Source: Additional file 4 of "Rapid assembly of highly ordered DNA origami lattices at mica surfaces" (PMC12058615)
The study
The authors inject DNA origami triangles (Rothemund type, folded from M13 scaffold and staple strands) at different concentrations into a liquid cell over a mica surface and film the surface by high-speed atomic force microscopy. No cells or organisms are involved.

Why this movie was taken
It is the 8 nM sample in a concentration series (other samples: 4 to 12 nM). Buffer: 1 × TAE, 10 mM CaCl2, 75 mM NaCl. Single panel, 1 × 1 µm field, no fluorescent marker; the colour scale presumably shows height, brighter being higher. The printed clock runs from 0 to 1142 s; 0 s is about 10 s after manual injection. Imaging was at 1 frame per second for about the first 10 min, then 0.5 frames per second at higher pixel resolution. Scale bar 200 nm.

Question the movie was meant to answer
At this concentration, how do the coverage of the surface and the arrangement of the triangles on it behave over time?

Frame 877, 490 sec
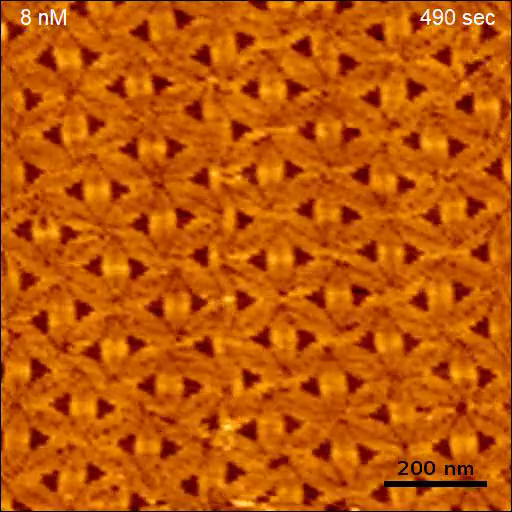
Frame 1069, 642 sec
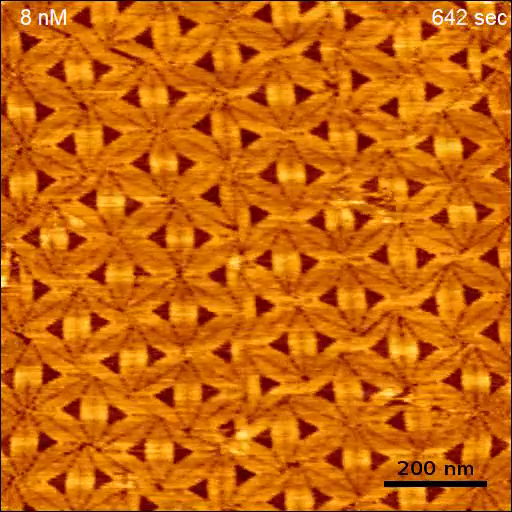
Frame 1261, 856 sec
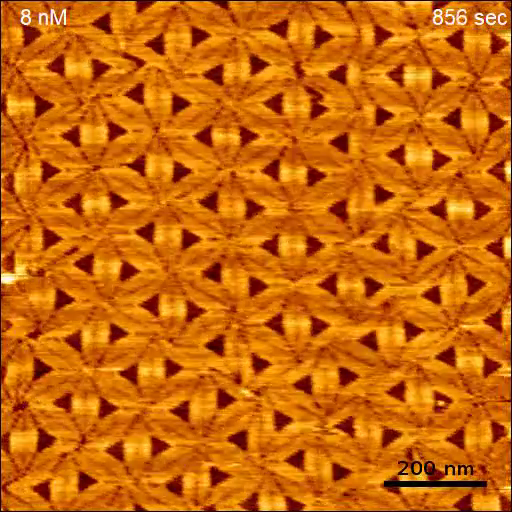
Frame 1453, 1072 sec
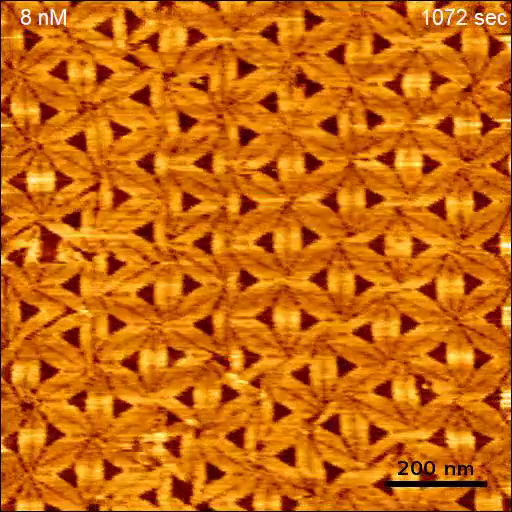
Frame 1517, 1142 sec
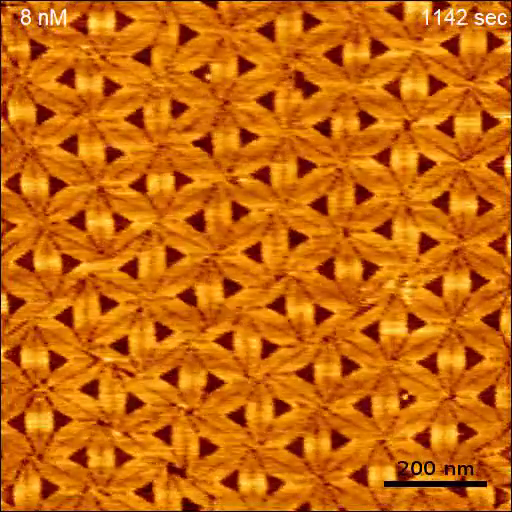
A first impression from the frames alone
The boundary is repaired through a burst of losses, not by gradual sliding. Frames, as recorded in the notes: the stagger survives to 1108 s, several triangle-sized openings with raised fragments appear together at 1112 s, and facing pairs occupy most of the area by 1136-1142 s. The contact sheet shows staggered columns at 1096 s and facing pairs at 1142 s. Inference: local melting and refilling can repair in about 30 s what hundreds of seconds of small slides did not. Simultaneous loss at several sites suggests cooperative failure of a strained strip, or a transient hard tip contact.

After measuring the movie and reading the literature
DNA triangle lattice fault removed in sudden jumps
In one film of a packed layer of DNA triangles, a misaligned strip that had appeared about 200 seconds earlier disappeared within about 30 seconds, after several triangle-sized gaps opened together and many triangles shifted at once; whether the scanning tip set this off is untested.

What could not be tested comes first: the movie holds no error or force signal, no labels, and only every third frame is available. The trigger, and whether triangles returned or were replaced, stay open. This is one event in one movie.

DNA triangles pack on mica by electrostatic interactions and crowding. In the good lattice, left- and right-pointing triangles face each other across flat sides. The first reader saw a staggered strip survive to 1108 s, break open at 1112 s and end as facing pairs by 1142 s. That sequence is real. Three openings, each about three times a normal hole, appear together at 1112 s where none existed at 1108 s, in the most abrupt frame change of the slow-scan segment. Unpaired triangles in the region fall from 10-14 to 0. However, the restored pairs are more oblique than before: the median offset rises from 6 to 9 pixels. Pairing was restored, not perfect order.

The proposed contrast, losses rather than sliding, is too sharp. At 1112 s, 26 of 89 triangles shifted by more than 8 pixels while 4 could not be matched; in the next kept frame 15 moved and 12 of 92 could not be matched. Abrupt displacement and openings act together. A later step at 1136 s moved 11, barely above background, and comparable steps at 1300 and 1312 did not restore or break the pairing. So jumps alone do not decide the outcome.

The strip was not simply an old growth fault. The region was well paired at about 830-890 s, and the stagger arrived around 920 s in a similar jump beside an opening. It had also been partly unpaired earlier.

I withdraw the idea that the strip was over-packed. The whole-field count falls from 89.0 to 83.7, but the strip itself loses only about 1.5, the left box held no excess, and contrast falls at the end.

The tip is a live suspect: openings and streaks lie in one scan band, and image sharpness dips in that frame only. No lasting tip change is visible.

Multiple openings also occur at 4, 10 and 12 nM, but removal of a strip was not seen in the three movies checked by eye. The source paper says single-triangle desorption starts annealing and does not show this event. A review reports a line defect forming and annealing in the same lattice through concerted rearrangement, and a bilayer study describes related boundary matching. This is a finely timed new case of a known process.

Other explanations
1. The tip triggered the openings (about 50%, compatible with the main explanation). For: openings and streaks lie in one scan band (y about 170-290 px, about 0.5 s of a 2 s frame); the authors allow for tip disturbance; HS-AFM dissociates even streptavidin-biotin. Against lasting damage: contrast and line noise stay in range; high-frequency power dips only at 1489 (0.137 against 0.149-0.156) and recovers. That dip is itself compatible with a transient tip or feedback disturbance, and a brief force spike is not excluded.
2. Refilling by triangles from solution (about 25%). For: openings close within tens of seconds. Against: count does not rise after repair. Not testable without labels.
3. Sliding with no loss (about 10%). Against: triangle-sized openings and 12 unmatched at 1492. For: local count changes by only about 1.5.
4. Display, drift or splice artefact (about 2%). Against: drift 1-2 px, surrounding lattice continuous.

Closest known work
Nearest: PMC9853508 (opened at passages, review; figure not seen): same triangles on mica; Fig. 1b caption reports formation and annealing of a line defect by HS-AFM (51.5 s apart), and the text says annealing needs concerted rearrangement of many neighbours. Left as new: only the finer timing and the coincidence of several openings with a collective shift, in one event.
PMC4560778 (opened at passages): cross-shaped origami on bilayers; boundaries matched through dissociation and association, excess units desorb. Differs: bilayer, blunt-end stacking.
PMC7496922 (opened at passages): tip-induced dissociation in HS-AFM; not a lattice.
PMC12058615 (opened, source): single-triangle desorption starts annealing.
PMC9268156, PMC8252642, PMC10024684: abstracts in search only.

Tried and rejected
Over-packed strip shedding surplus triangles: considered and withdrawn, because local counts do not carry it. A check returned no output, replaced by a check. Dark fraction does not isolate the event (0.0851 at 1489, 0.0857 at 1504). Median |dy| went the wrong way for repair. Counts during 1489-1507 rise (left box 35.7 to 38.8), mostly because odd gaps are detected as holes. Unpaired counts were also 2-8 at the listed frames 1003-1165, so the region was not fault-free from the start.

